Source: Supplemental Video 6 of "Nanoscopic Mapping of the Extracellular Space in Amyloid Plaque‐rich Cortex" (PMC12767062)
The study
The authors use shadow imaging and single-particle tracking to study the extracellular space in and around amyloid plaques in the cortex of APP/PS1 mice, a model of Alzheimer's disease, and of wild-type mice.

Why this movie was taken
It is an example of the raw recordings used for particle tracking. A living acute brain slice from an APP/PS1 mouse (females, about 8 months old) was incubated for 40 min with quantum dots (655 nm emission, about 34 nm hydrodynamic diameter, PEG-coated and carrying antibody fragments), rinsed for 8 min, and filmed at 35°C on a spinning disk confocal, about 20 µm deep. Red is the quantum dot channel. Single panel; the field includes a cortical plaque, but its position is not marked in the frames. The methods give 28 frames per second for 1 min; no clock is printed, and the file appears to contain repeated frames, so its exact timing is unsure. Scale bar 20 µm.

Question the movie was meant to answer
How do the quantum dots behave over time in this tissue, and does their number or movement differ between parts of the field?

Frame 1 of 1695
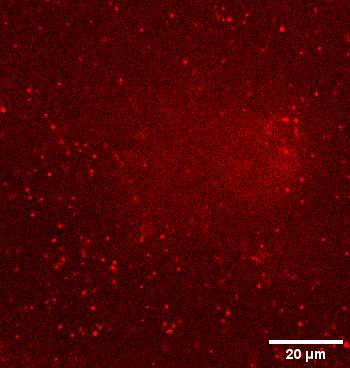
Cortical tissue is a dense felt of neurites, glial processes and cell bodies, separated by fluid- and matrix-filled clefts typically tens to hundreds of nanometres wide. Through this extracellular space, ions, transmitters and soluble amyloid-β spread by diffusion, slowed by winding paths, dead ends, matrix and binding. In APP/PS1 mice, deposited amyloid forms plaques, which in other work are ringed by reactive microglia, astrocytes and swollen neurites, so the clefts there may be remodelled. The PEG-coated quantum dots, about 34 nm across, probe which clefts admit a particle of that size and how freely it moves.

After 40 min of loading and a rinse, dots have penetrated the slice to this depth, appearing as scattered puncta, probably single dots or small groups. They are unevenly distributed: many lie in the neuropil at lower left, whereas a broad central area extending to the right holds few distinct puncta and a diffuse glow, with several bright dots along its right side. This area could be the plaque, its haze coming from autofluorescence or out-of-focus dots, but a cell body or vessel could also exclude dots. One frame cannot separate diffusing dots from those trapped, bound to membranes or taken up by cells.

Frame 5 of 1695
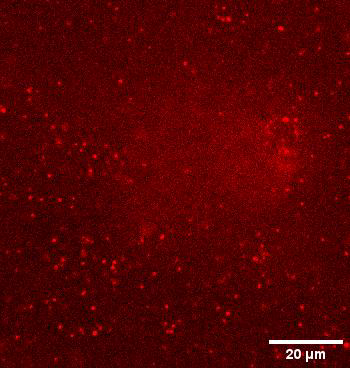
Most quantum dots are held nearly still while a minority change, so the tissue restrains them strongly over this fraction of a second. In water, a 34 nm particle at 35°C would typically wander a few micrometres in about 0.14 s, the nominal interval. Yet many dots in the left-hand neuropil, and those at the right side of the hazy area, stay within roughly half a micrometre of where they were. They are probably confined in narrow clefts, slowed by matrix, or stuck to membranes or inside cells, which a few frames cannot distinguish.

Other dots in the left neuropil disappear, and new ones appear nearby. At the edge of the hazy area, a faint streak gives way to a compact punctum, perhaps one dot moving and then pausing. Diffusion through the thin focal plane could explain this turnover, but so could quantum dot blinking. The hazy area remains sparse, consistent with a lasting barrier or poor detection there.

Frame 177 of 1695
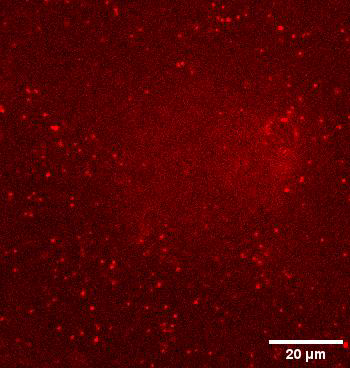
The tissue contains at least three kinds of quantum dot: some held at fixed sites, some wandering within small territories, and some that vanish or appear. Nominally about 6 s have passed, long enough for a free 34 nm particle to wander some 20 µm. Yet about half of the dots still have a dot within half a micrometre of their earlier position, including several along the right side of the hazy area. The slice's shared drift adds less than 0.2 µm. These dots are probably bound, internalised or caught in tight clefts.

Others move step by step over 2–3 µm, in the left neuropil, above the hazy area and toward its upper right, and make up about a third of the dot time that can be followed. Their intermediate positions favour slow travel through connected clefts over blinking. One shifts by about 1.5 µm within the upper part of the haze, so particles this size can move there.

Turnover is similar in the left neuropil and on the right. Some spots fade and return in place, which favours blinking of held dots; others may be crossing the focal plane. The hazy core does not fill, and its glow persists.

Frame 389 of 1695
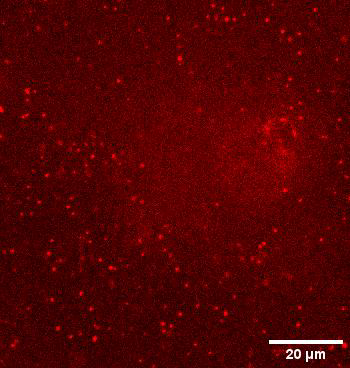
The restrained dots show two behaviours: some stay at one site, while others wander within small local domains. Nominally another 7.5 s have passed. In the left neuropil, a loose group of three spans about 4 µm: its two outer members light and darken at fixed sites, whereas the middle one keeps shifting within about a micrometre. Nearby, a dot ranges some 3 µm to one side of a bright held dot, passing through positions between. A dot above the hazy area shifts over a micrometre or two. The moving dots fit slow diffusion in connected clefts; the outer pair fits blinking of held dots better.

Along the left margin of the hazy area, a few dots brighten. One keeps its site while a neighbour then wanders over about 3 µm, so this border is neither empty nor closed to movement. The interior stays sparse. At its right side, a fixed arc about 8 µm across persists, probably dots bound to or taken up by a cell, or autofluorescent plaque material.

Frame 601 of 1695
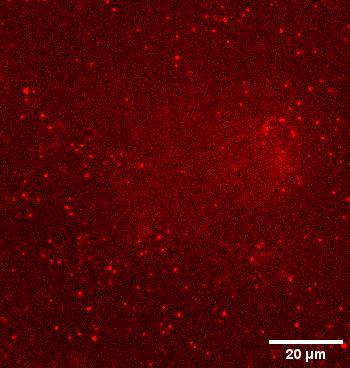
The left neuropil keeps using the same small domains, but it mixes held and wandering quantum dots. Over another nominal 7.5 s, the group of three stays within about 4 µm: its outer members switch on and off in place, and the middle one shifts within about a micrometre. In the neighbouring group nearer the edge of the field, dots move over about 2 µm, and dots in the row above the hazy area shift by several micrometres. These movers probably explore connected clefts that they rarely leave.

Other dots stay at their sites apart from a shared drift of about a third of a micrometre, including one at the left margin of the hazy area. Below it, a pair at this margin fades, partly returns and is then lost, so retention or visibility there is not uniform.

The arc persists, but the tissue beside it is not static. Just right of it, a dot travels back and forth over nearly 3 µm. Just below it, another appears for about 2 s and moves some 3 µm before it is lost. The hazy interior gains only a few faint puncta, some held and some shifting slightly.

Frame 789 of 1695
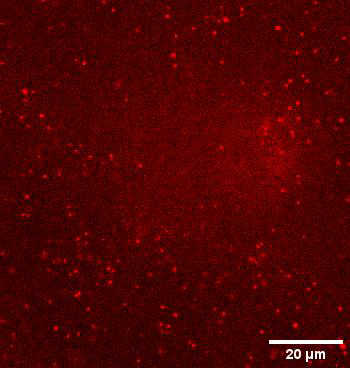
One quantum dot crosses part of the hazy tissue, creeping nearly 5 µm through its upper region, from well left of the arc toward it, over about 7 s, slightly more than this nominal 6.7 s interval. It passes through a chain of positions, so blinking of neighbours cannot explain it. The haze is therefore not wholly closed to particles this size, at least at its upper side, provided the dot lies within the tissue producing the glow. Its pace is far below free diffusion, as expected if a cleft, matrix or transient binding restrains it. Another interior dot stays at one site, so held and moving dots coexist there too.

In the left neuropil, the outer two of the group of three keep the same sites, one of them empty at the end, and probably blink; only the middle one jiggles within about a micrometre. The neighbouring group is more mobile: a dot at its top works around a path about 2–2.5 µm wide, which suggests diffusion around a small process.

Dots also come and go right of the hazy area. Glow across the field has been fading gradually since the start, more likely bleaching than a local change.

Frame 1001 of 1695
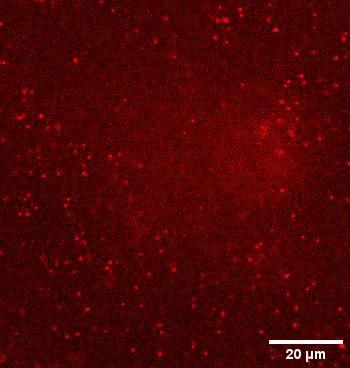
The tissue still holds some quantum dots at discrete sites while letting others creep. In the left neuropil, the group of three regains its empty uppermost position and then keeps all three, nominally for about 5 s. The outer two barely move, so they are probably bound, internalised or trapped and blinking; the middle one still jiggles within about a micrometre.

The neighbouring group keeps moving. A dot at its top travels continuously over more than 2 µm around a small loop until past the middle of the interval, returning to places it visited before, so reuse of a site does not by itself mean blinking. In the darker tissue above the haze toward the left, a dot that has been creeping for several seconds comes up beside one that stays put, and a single spot is left there. A dot above the arc ranges about 4 µm.

In the hazy interior, the dot I described as staying put becomes too faint to pick out in single frames, but its site still glows weakly. Another appears roughly 11 µm away early in the interval and stays there, either newly arrived in the focal plane or switched on. The interior remains sparse, while the fixed arc at its right side persists.

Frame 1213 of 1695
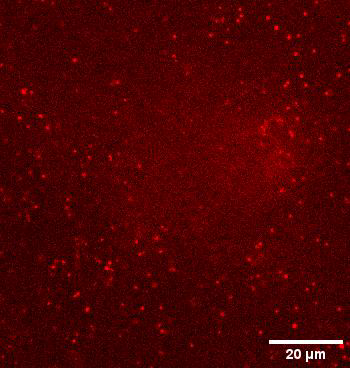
The tissue around the right side of the hazy area mixes held and wandering dots, as the left neuropil does, over another nominal 7.5 s. Three dots just above the arc keep their sites almost throughout, one dimming late, more like blinking or a small focus shift than diffusion away. Right of the arc, one dot stays near its site while another wanders nearly 3 µm beside it, sometimes coming within about 2 µm of the first. Its track is continuous, so it probably moves along a local cleft and does not merely alternate with a blinking neighbour.

Farther above the arc, a dot sweeps about 4 µm in less than 3 s along the edge of a round patch that contains no dots. It may be following the cleft around a cell process.

The bright spot just below the arc and the arc itself both stay. The arc's lobes surround a darker centre, which could also be lipofuscin or captured dots around a cell nucleus, besides the plaque material I suggested.

The hazy interior is sparse but not empty: the dot that appeared last time persists, shifting by less than a micrometre, and another jiggles near the upper border.

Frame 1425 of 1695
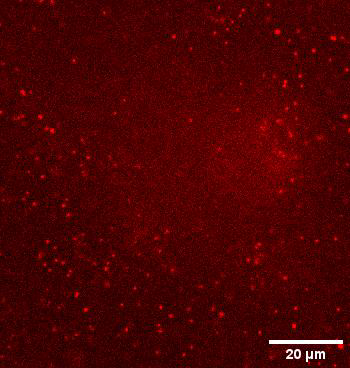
The tissue around the hazy area keeps holding some dots at fixed sites while others wander, for another nominal 7.5 s. The three dots above the arc stay in place, and one that dimmed earlier is bright again at the same site, favouring blinking or focus changes over escape. Right of the arc, the wandering dot continues to range over a few micrometres beside its nearly fixed neighbour.

At the left margin of the haze, a dot appears and moves about 3 µm in roughly 2 s before it is lost, so this border still admits movement.

The bright spot just below the arc goes dark for a few seconds and then returns in place, as a blinking held dot or a cluster of them would. Meanwhile, spots appear briefly at sites 2–3 µm away; these may be dots passing through or separate blinking dots.

In the interior, the dot that appeared near frame 800 persists within about half a micrometre of its site. Other interior dots remain sparse.

In the left neuropil, more sites are lit around the group of three, while some neighbours dim. This needs no net influx, since held dots could simply have switched back on.

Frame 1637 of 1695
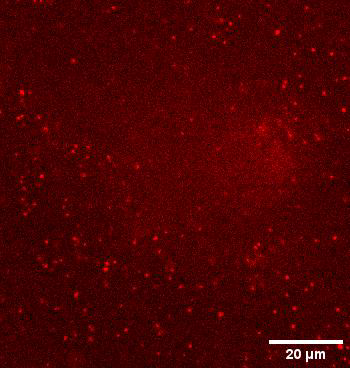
Some quantum dots travel between nearby places in the tissue, even though most stay restrained over this further nominal 7.5 s. Right of the arc, the wandering dot moves closer to its nearly fixed neighbour: they start almost 4 µm apart, come to within about 2 µm with both visible, and for a moment merge into one elongated spot. That is movement of one dot toward another, probably along a shared cleft. Streaks in single frames add little, because compression can draw them. Below the arc, a second spot beside the bright one shifts by more than a micrometre, again suggesting local movement.

The arc keeps its left, upper and right parts, the upper one somewhat dimmer than at the start, so it behaves as a fixed structure.

In the left neuropil, a cluster nearest the haze brightens late while the group of three dims, more redistribution of lit sites than clear net gain. Near that group, another dot ranges about 3 µm. A dot recurs at the haze's left margin, and the interior keeps only a few faint spots, two near their earlier sites. Dots remain far scarcer there than in the neuropil.

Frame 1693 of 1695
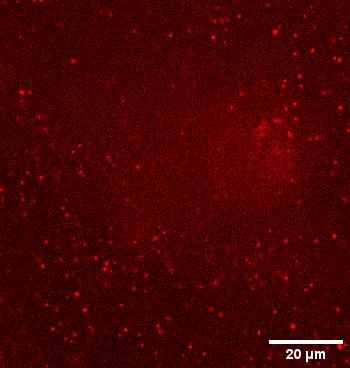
The tissue ends the recording much as it began, with many quantum dots held at fixed sites, a smaller set wandering locally, and far fewer distinct dots in the hazy area than in the neuropil. Over a nominal 2 s, a column of spots in the left neuropil brightens and then fades to a fainter pair near the same sites, while a cluster above it loses members. Blinking of held dots explains both best.

Blinking does not explain everything. In this same interval, a dot at the upper right shifts by nearly 3 µm, one in the group at the edge of the left neuropil by about 2 µm, and the wandering dot right of the arc by about 2 µm. Single-frame streaks, including an oblique one at the dot on the haze's left margin, are weaker evidence because compression can draw them; that dot keeps its place.

The hazy interior never visibly fills. Dots of equal brightness stand out about as well against its glow as against the darker neuropil, so the glow alone is unlikely to hide them. Restricted access, uneven loading, or a cell or plaque core excluding dots remain possible.

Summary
The movie is best explained by cortical tissue that holds many quantum dots at discrete sites while letting a substantial minority wander slowly within territories of a few micrometres. Times are nominal, at 28 frames per second. From the start, dots were plentiful in the lower-left neuropil and sparse in the central hazy area. Within about 0.14 s most had barely moved, whereas a free 34 nm particle would typically wander micrometres. By 6–14 s, some dots stayed, some vanished or lit up, and others crept over 2–3 µm. In a group of three in the left neuropil, the outer two blinked at fixed sites while the middle one kept jiggling. At about 20–27 s one dot crept nearly 5 µm through the upper haze. From about 14 s to the end, a dot was repeatedly seen ranging over a few micrometres right of the arc, and late on it approached a nearly fixed neighbour. The field drifted together by about 2 µm, which is slice movement and not diffusion. Binding, uptake into cells and trapping in tight clefts could each hold dots. In cultured rat hippocampal slices, blocking endocytosis did not change quantum dot tracks, which points to extracellular restraint there (PMC10242443).

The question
After drift correction, about 60% of 3-s track stretches stay within 0.2 µm (root-mean-square), and about a quarter range beyond 0.3 µm. The wanderers move roughly a hundred times more slowly than expected in water, and their spread grows less than proportionally with time, as in confined diffusion. Dots too fast to follow between sampled frames would be missed. Total number stays near 130 detected dots per frame. Number differs strongly by region: about 2.5 dots per 100 µm² in the lower-left neuropil against 0.3 in the broad central area. Movement is patchy too: about a third or more of stretches wander in the neuropil left of the haze and at the upper right, but only about 4% in the lower right. The haze contains both held and moving dots, too few for a firm comparison. A companion wild-type field had fewer wanderers by the same measure, but single fields with uncertain timing cannot link this to amyloid. The plaque is unmarked.

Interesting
First, the sparse zone extends beyond the haze into darker tissue toward the upper left, and dots of equal brightness stand out about as well in both haze and neuropil. Glow hiding dots is therefore unlikely to be the whole explanation; poor access, cell bodies or uneven loading could contribute. I am fairly sure of the pattern, not its cause. Shadow imaging and an amyloid dye in the same field, with a small diffusible tracer, would test it.

Second, some wandering dots trace hollow rings: at the upper right, positions over the minute circle an empty patch with a ring about 3.5 µm across, and a smaller loop lies at the left. They may be following the cleft around a dendrite or other process. I am confident of the ring-shaped use of space, less sure of what fills the centre. A membrane or shadow image of the same place would show it.

Third, the arc's parts drift with the tissue and persist throughout, while dots move beside it. They could be lipofuscin, plaque material or dots in a phagocyte. I am confident they persist but unsure of their identity. Imaging before loading, spectral measurement and microglial labelling would separate these.

